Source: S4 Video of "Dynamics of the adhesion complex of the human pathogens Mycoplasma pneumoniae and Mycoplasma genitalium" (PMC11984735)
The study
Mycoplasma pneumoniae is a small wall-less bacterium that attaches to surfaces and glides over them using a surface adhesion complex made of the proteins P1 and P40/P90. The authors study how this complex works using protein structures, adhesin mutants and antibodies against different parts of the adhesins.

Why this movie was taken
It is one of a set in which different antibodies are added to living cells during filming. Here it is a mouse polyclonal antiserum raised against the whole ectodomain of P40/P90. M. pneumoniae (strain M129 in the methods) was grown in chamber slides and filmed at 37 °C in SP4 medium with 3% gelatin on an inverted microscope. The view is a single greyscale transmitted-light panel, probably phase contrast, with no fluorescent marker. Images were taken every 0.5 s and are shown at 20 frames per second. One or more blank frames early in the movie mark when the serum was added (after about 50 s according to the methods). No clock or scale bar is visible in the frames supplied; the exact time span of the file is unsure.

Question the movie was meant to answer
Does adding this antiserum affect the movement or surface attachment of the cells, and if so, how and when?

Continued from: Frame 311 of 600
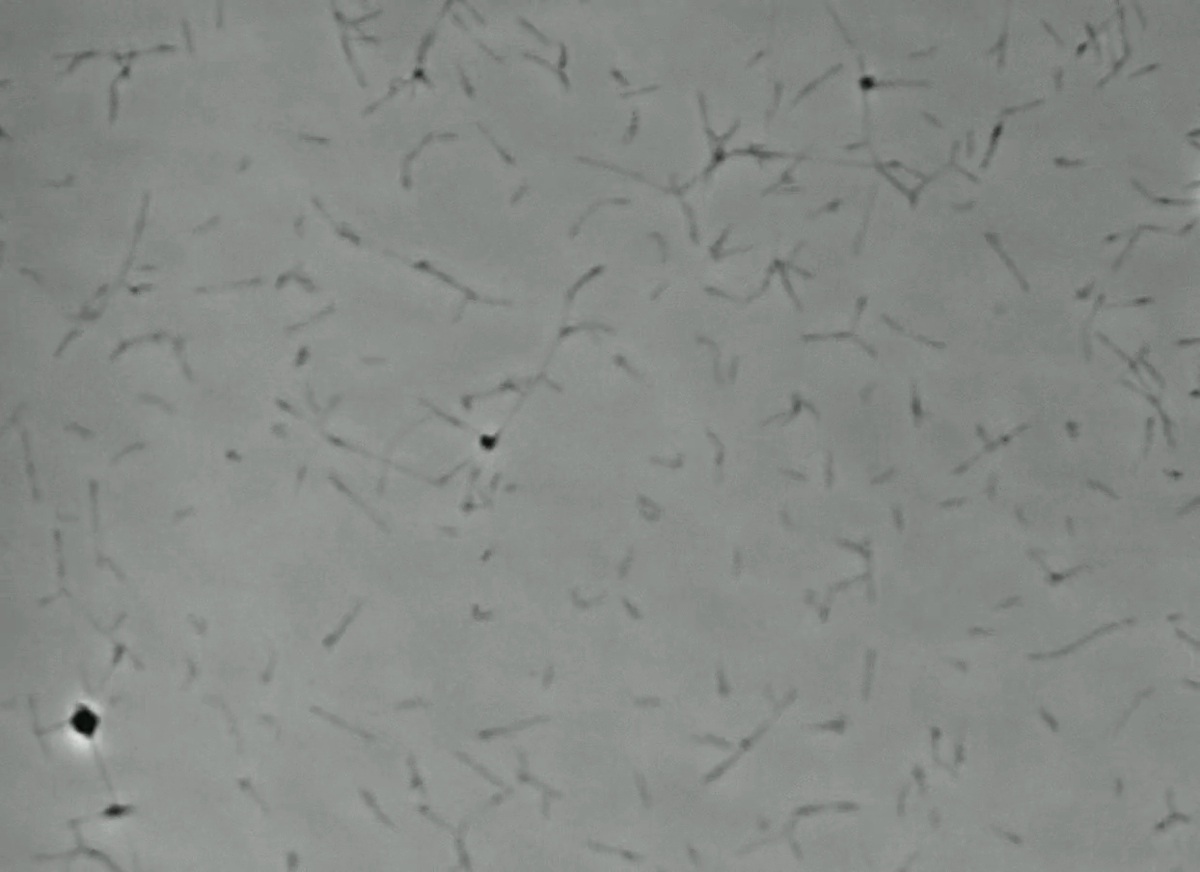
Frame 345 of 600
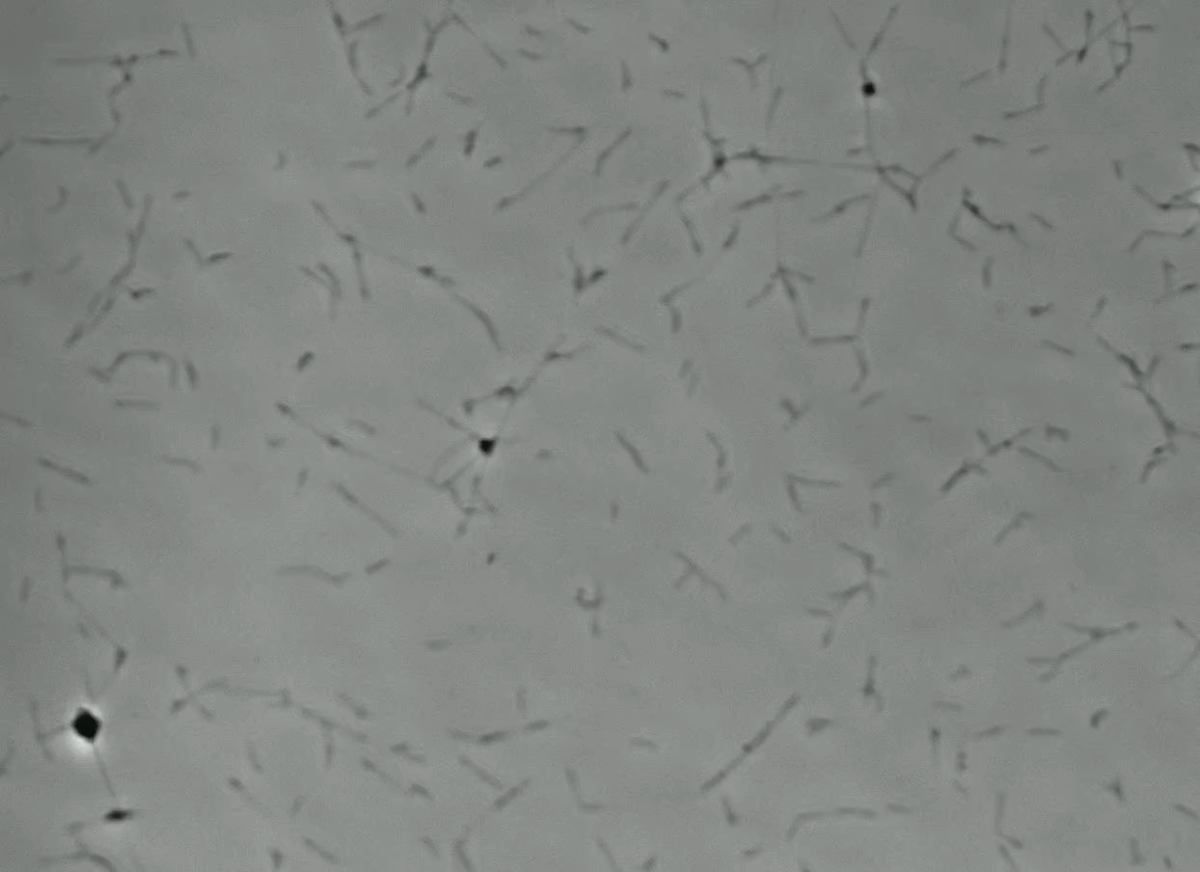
*M. pneumoniae* cells are still gliding through another 17 s (nominal timing), a little over two minutes after serum addition. Free rods take new places and headings roughly every 3 s, right up to the current frame, so enough P1–P40/P90 complexes still cycle between binding and release.

Contacts form and break within seconds. A cell closes the arched chain on the left into a loop with the rod below it, then the link opens again. Rods merge end to end with the long chain beside it and separate within about 5 s. The upper-right clump loses its long extension and the body at the top loses its arm, while other rods lengthen the upper-left group. Any antibody crosslinking is therefore too weak or too rare to hold most contacts.

The stalled rod left of the central clump still does not move, and the rod below the arch stays nearly fixed after arriving. Some cells thus pause while attached, but no spreading stall or detachment is visible.

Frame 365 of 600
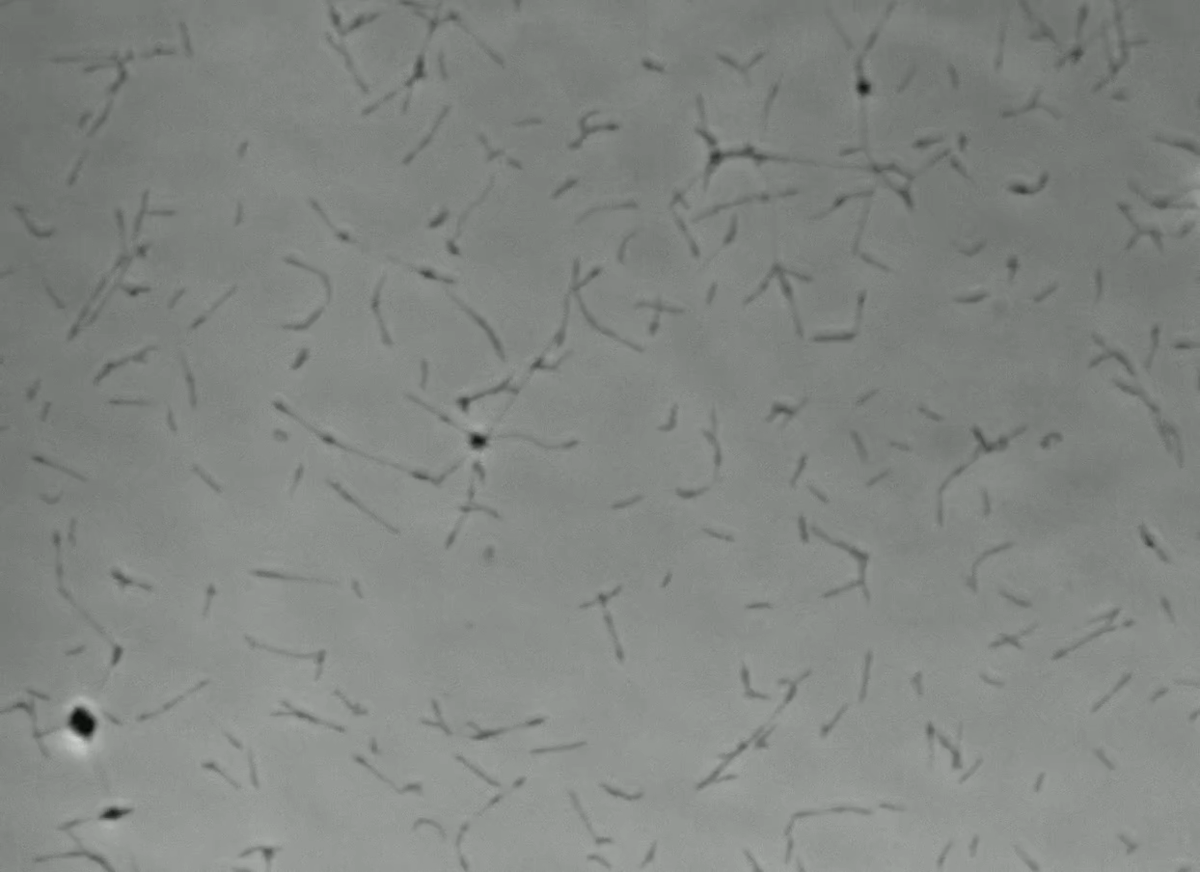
*M. pneumoniae* cells are still gliding across these 10 s (nominal timing), about two and a half minutes after serum addition. A dark, compact cell or pair at the lower end of the chain near the right edge separates from it, then moves steadily away by one to two of its own lengths in about 6 s. It can be followed even through the defocus, and the chain stays behind, so attached gliding fits better than flow. Antibody has therefore not locked the adhesion complexes of this cell.

The central clump gains a wavy extension on its right and changes its lower branches, while the branched group below the chain loses its lower tail. Cells are probably joining and leaving here, so contacts are not being fixed by crosslinking. When focus returns, rods are as numerous as before, showing no mass detachment. The stalled rod left of the central clump still holds its place, so pausing remains limited to some cells; only a modest slowing could still be hidden.

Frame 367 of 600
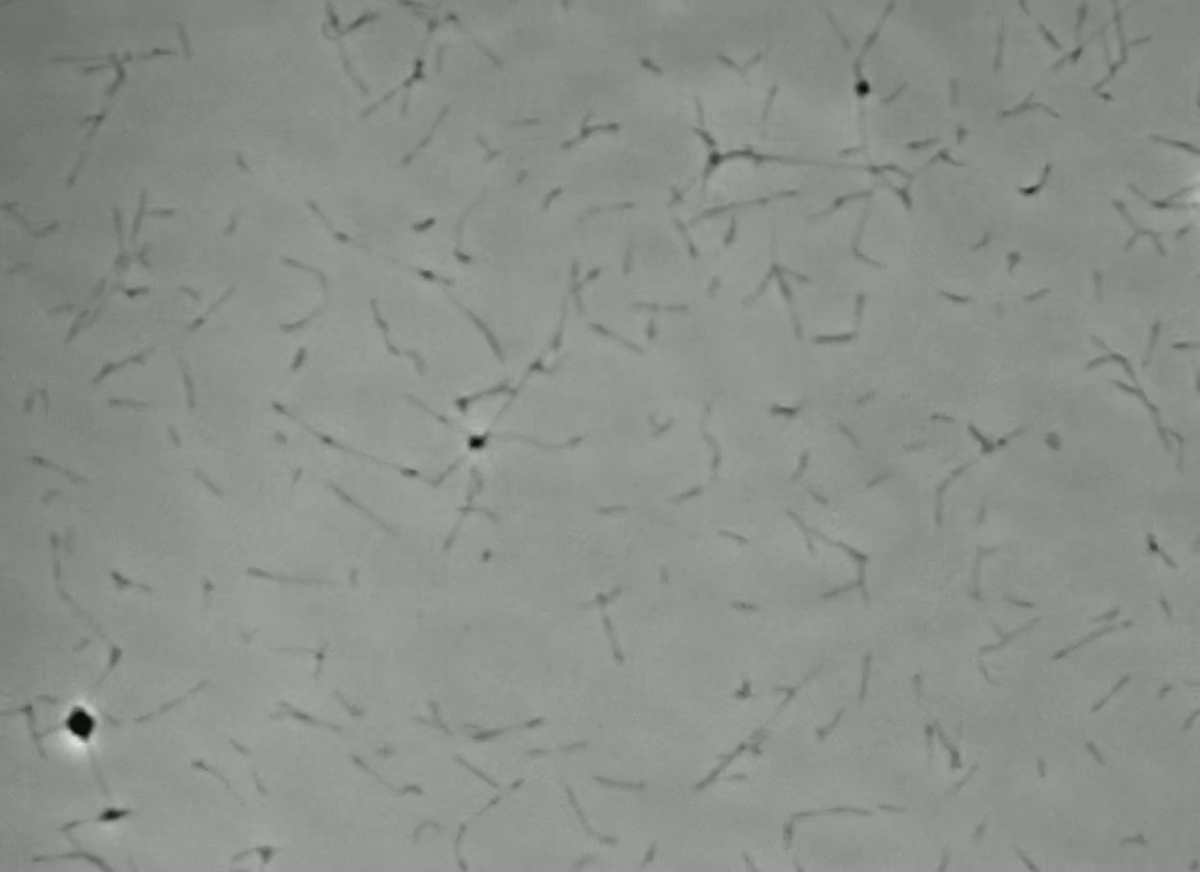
*M. pneumoniae* cells take short gliding steps during this single second (nominal timing), so at least some P1–P40/P90 complexes still bind and release under the antiserum. In the open area on the right, one horizontal rod advances by about half a cell length and a nearby rod shifts and turns, while the star and the branched groups around them barely move. Beside the dense-bodied clump, a free rod closes in on the dense body. Movement differing from cell to cell favours gliding over flow or stage drift, and steps below one cell length per second fit the modest gliding speeds known from other work.

The stalled rod left of the central clump still has not moved. Fainter rods, and the strand reappearing below the dense body, follow a brief focus shift, so they do not show detachment or new contacts. One second is too short to judge slowing; no sudden stall or release occurs.

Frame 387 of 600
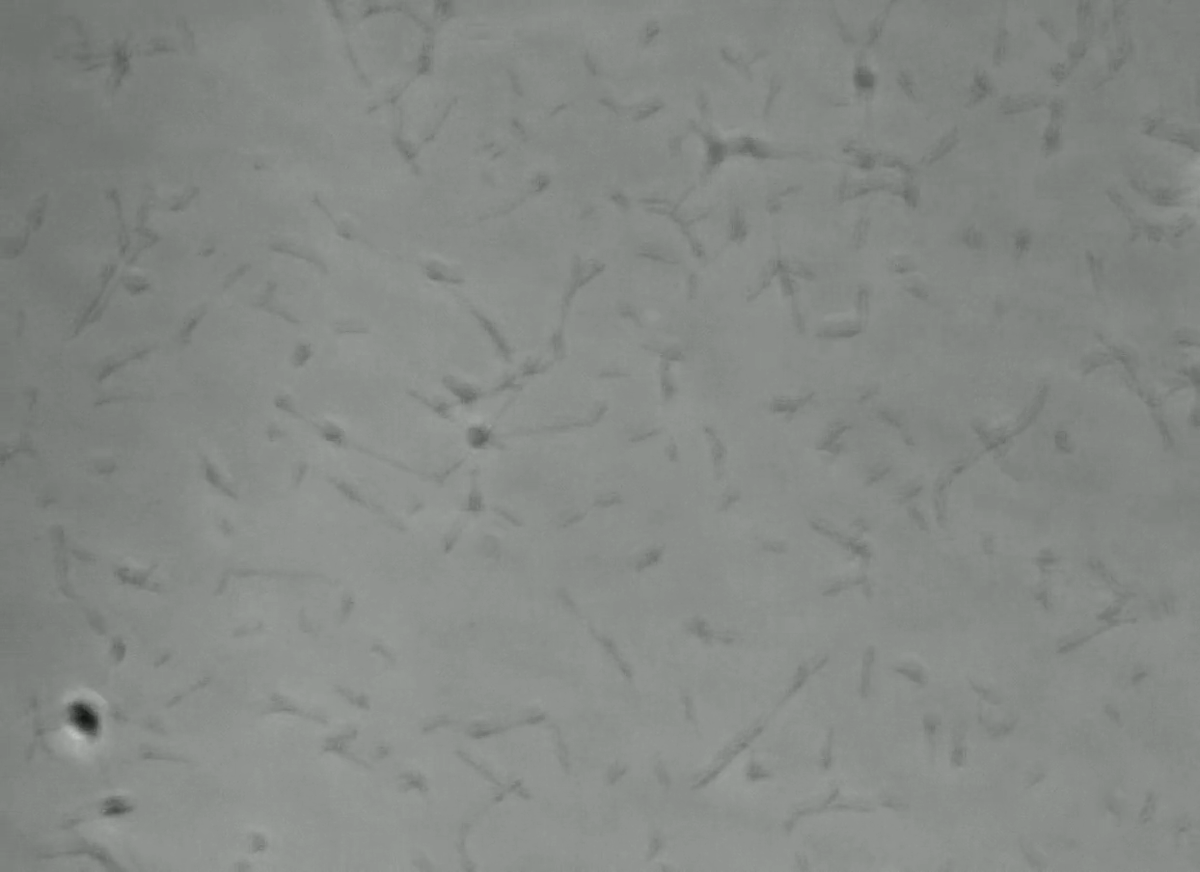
*M. pneumoniae* cells are still gliding through these 10 s (nominal timing), so adhesion complexes continue to bind and release between two and a half and three minutes after serum addition. In the lower right, short rods take new positions and headings every 1.5–2 s. Rods converge on the star there and, within about 5 s, line up into a longer arm; others gather at the upper end of a nearly stationary diagonal chain.

Contacts also open: the dark cell near the right edge meets a chain, stays for about 3 s, and then that arrangement is gone. This exchange still argues against widespread crosslinking.

Several cells do hold still. An upright rod beside the long diagonal chain and two upright rods below it barely move while neighbours pass, and the rod left of the central clump remains stalled. Antibody could be locking some complexes, but similar pausing was seen earlier. The final fading is defocus, with the main groups still in place, so it is not detachment.

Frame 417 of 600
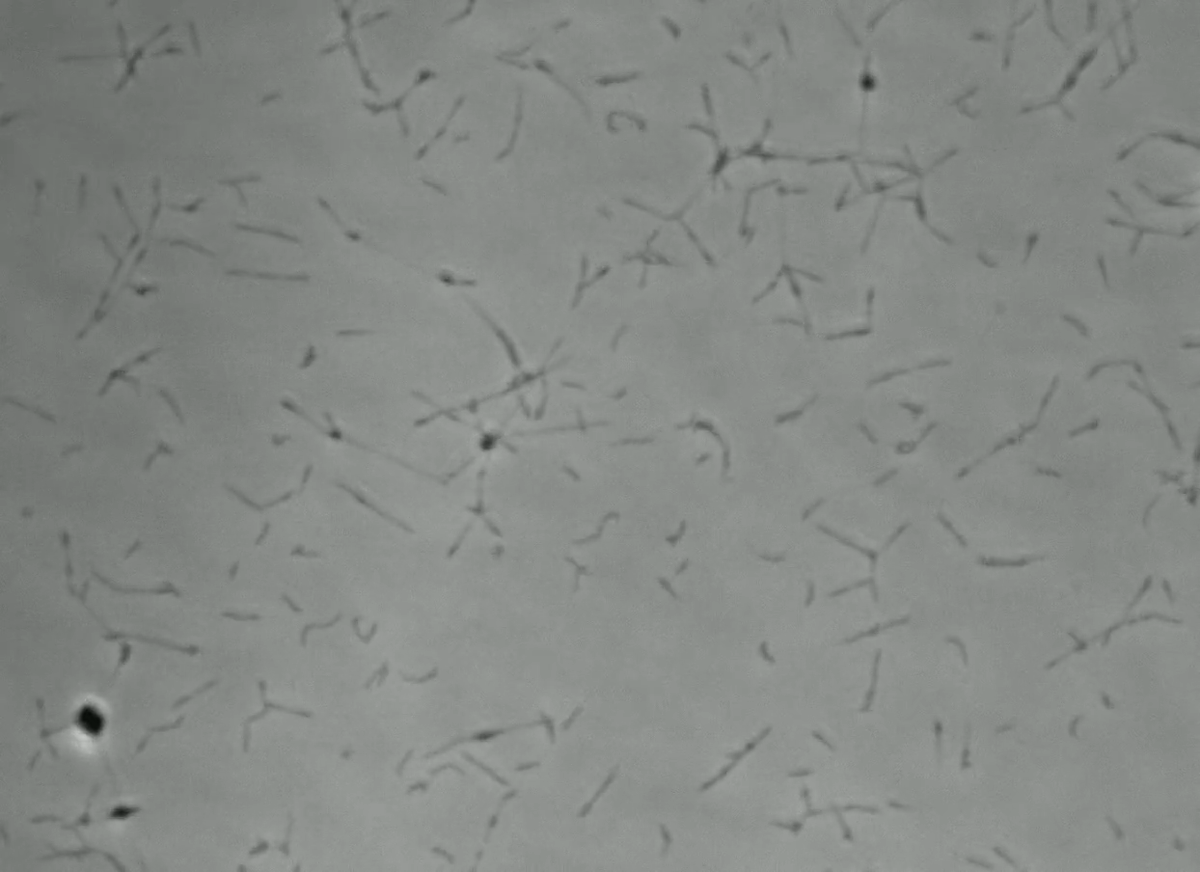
*M. pneumoniae* cells keep gliding through these 15 s (nominal timing), about three minutes after serum addition. Below the branched chain on the left, what appears to be one rod moves steadily away by one to two cell lengths over about 12 s, so its adhesion complexes are still being released and rebound.

Contacts still open: the long diagonal chain near the lower edge loses its upper half within about 5 s, and the central clump's upper-right branch breaks up. Rods also gather, one long rod ending across the cell above the dense-bodied clump.

Some groups set and then hold. To the right of the branched chain, a three-armed group rearranges into a straight chain within about 5 s, then barely moves for 7 s. The rod left of the central clump and the two upright rods at lower right stay fixed too. Opposed pulling or antibody could hold them; neither hold nor detachment is spreading through the population.

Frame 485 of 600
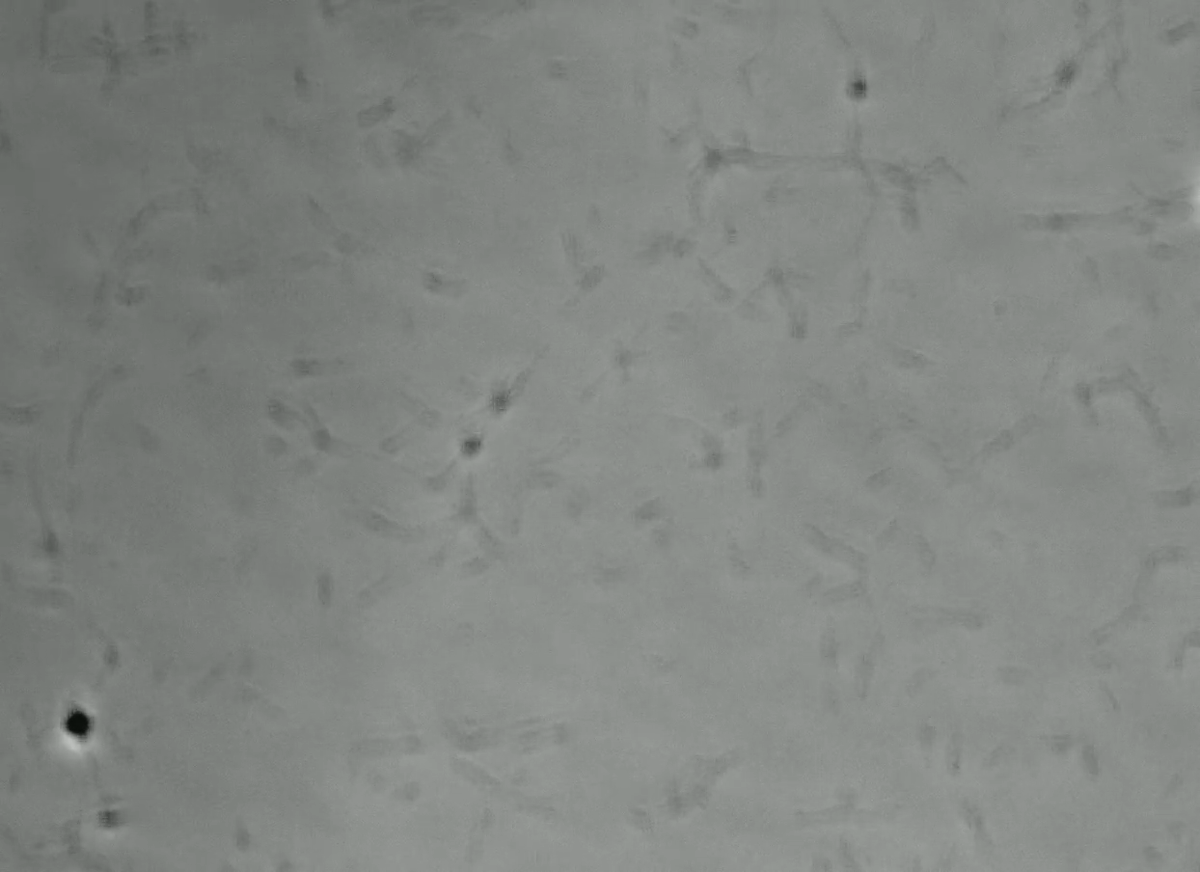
*M. pneumoniae* cells are still gliding and regrouping over these 34 s (nominal timing), about three and a half minutes after serum addition, so many adhesion complexes still bind and release. Free rods left of and above the central clump are rearranged at each step of about 6 s, until focus is lost at the end. Somewhat fewer of the rods that can be followed are moving than before serum, about 43% against 54%, but those that move are as fast; more pausing, a changed mixture of cells or weaker contrast could explain this.

The central clump's long upper branch breaks into several cells within about 6 s. Cells then draw together into a compact second knot beside the clump, which is still distinct in the blurred current frame. Rods also line up near the right edge and stay grouped for some 15 s. Gliding encounters could build both groups, but early antibody crosslinking is possible if they persist.

The stalled rod left of the clump remains in place and gains neighbours, so it may act as an obstacle where gliding cells gather. A horizontal rod above it holds still for at least 17 s and is then gone from its place, so that pause was probably reversible. The final fading is defocus, not detachment.

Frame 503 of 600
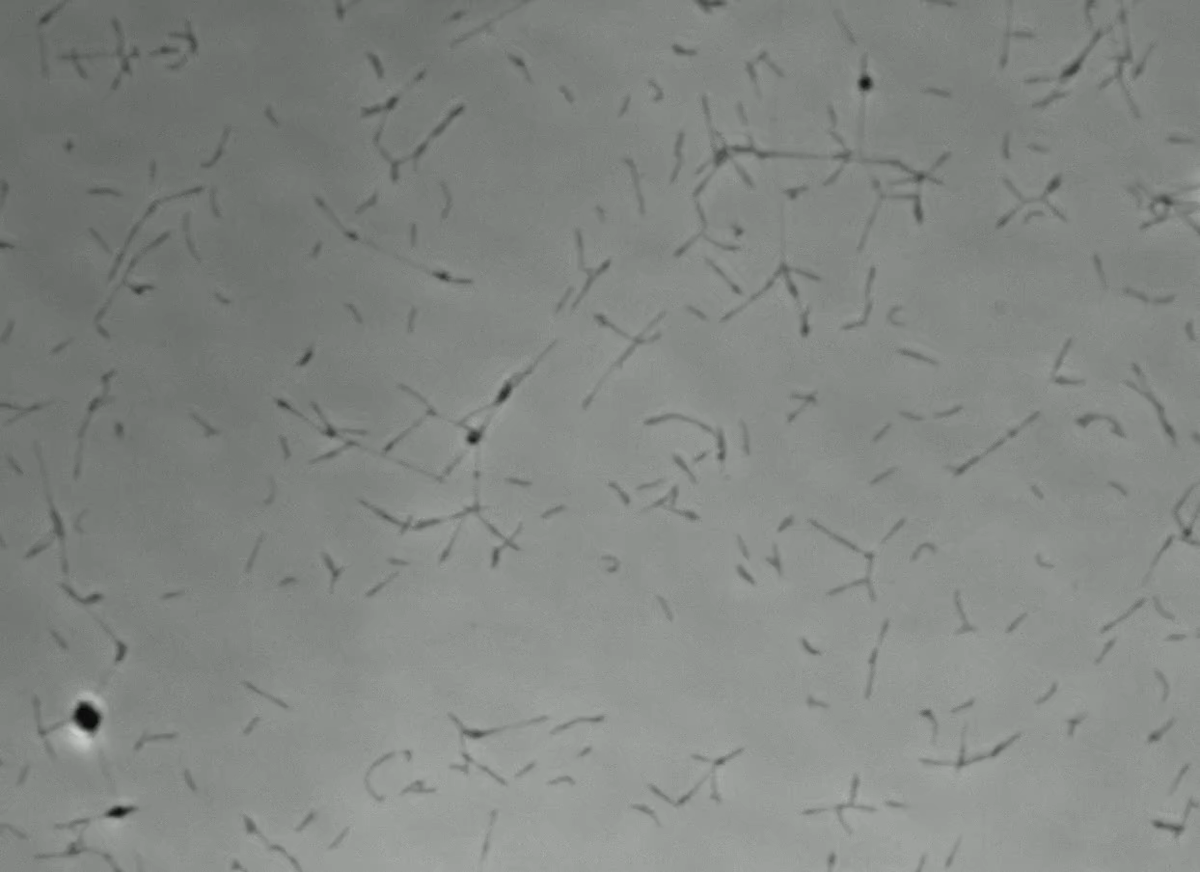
*M. pneumoniae* cells remain attached and many are still gliding 9 s later (nominal timing), more than three and a half minutes after serum addition. Enough adhesion complexes therefore still cycle. When focus returns rods are again numerous, so their near-disappearance was defocus rather than detachment.

Mobility differs sharply between neighbours. Between the dense-bodied clump and the central clump, three rods, including the long-stalled one, hold nearly the same place and angle for about 7 s, and one gains a side contact. Around them, the curved cells beside the dense body leave and other rods arrive. Antibody could be locking the fixed rods, but similar pausing occurred from the start.

The second knot on the central clump draws out into a longer, thicker segment along the branch, and the row of rods near the right edge regroups into an X. Neither looks rigidly crosslinked, although the knot's cells have not clearly separated. Modest slowing remains possible.

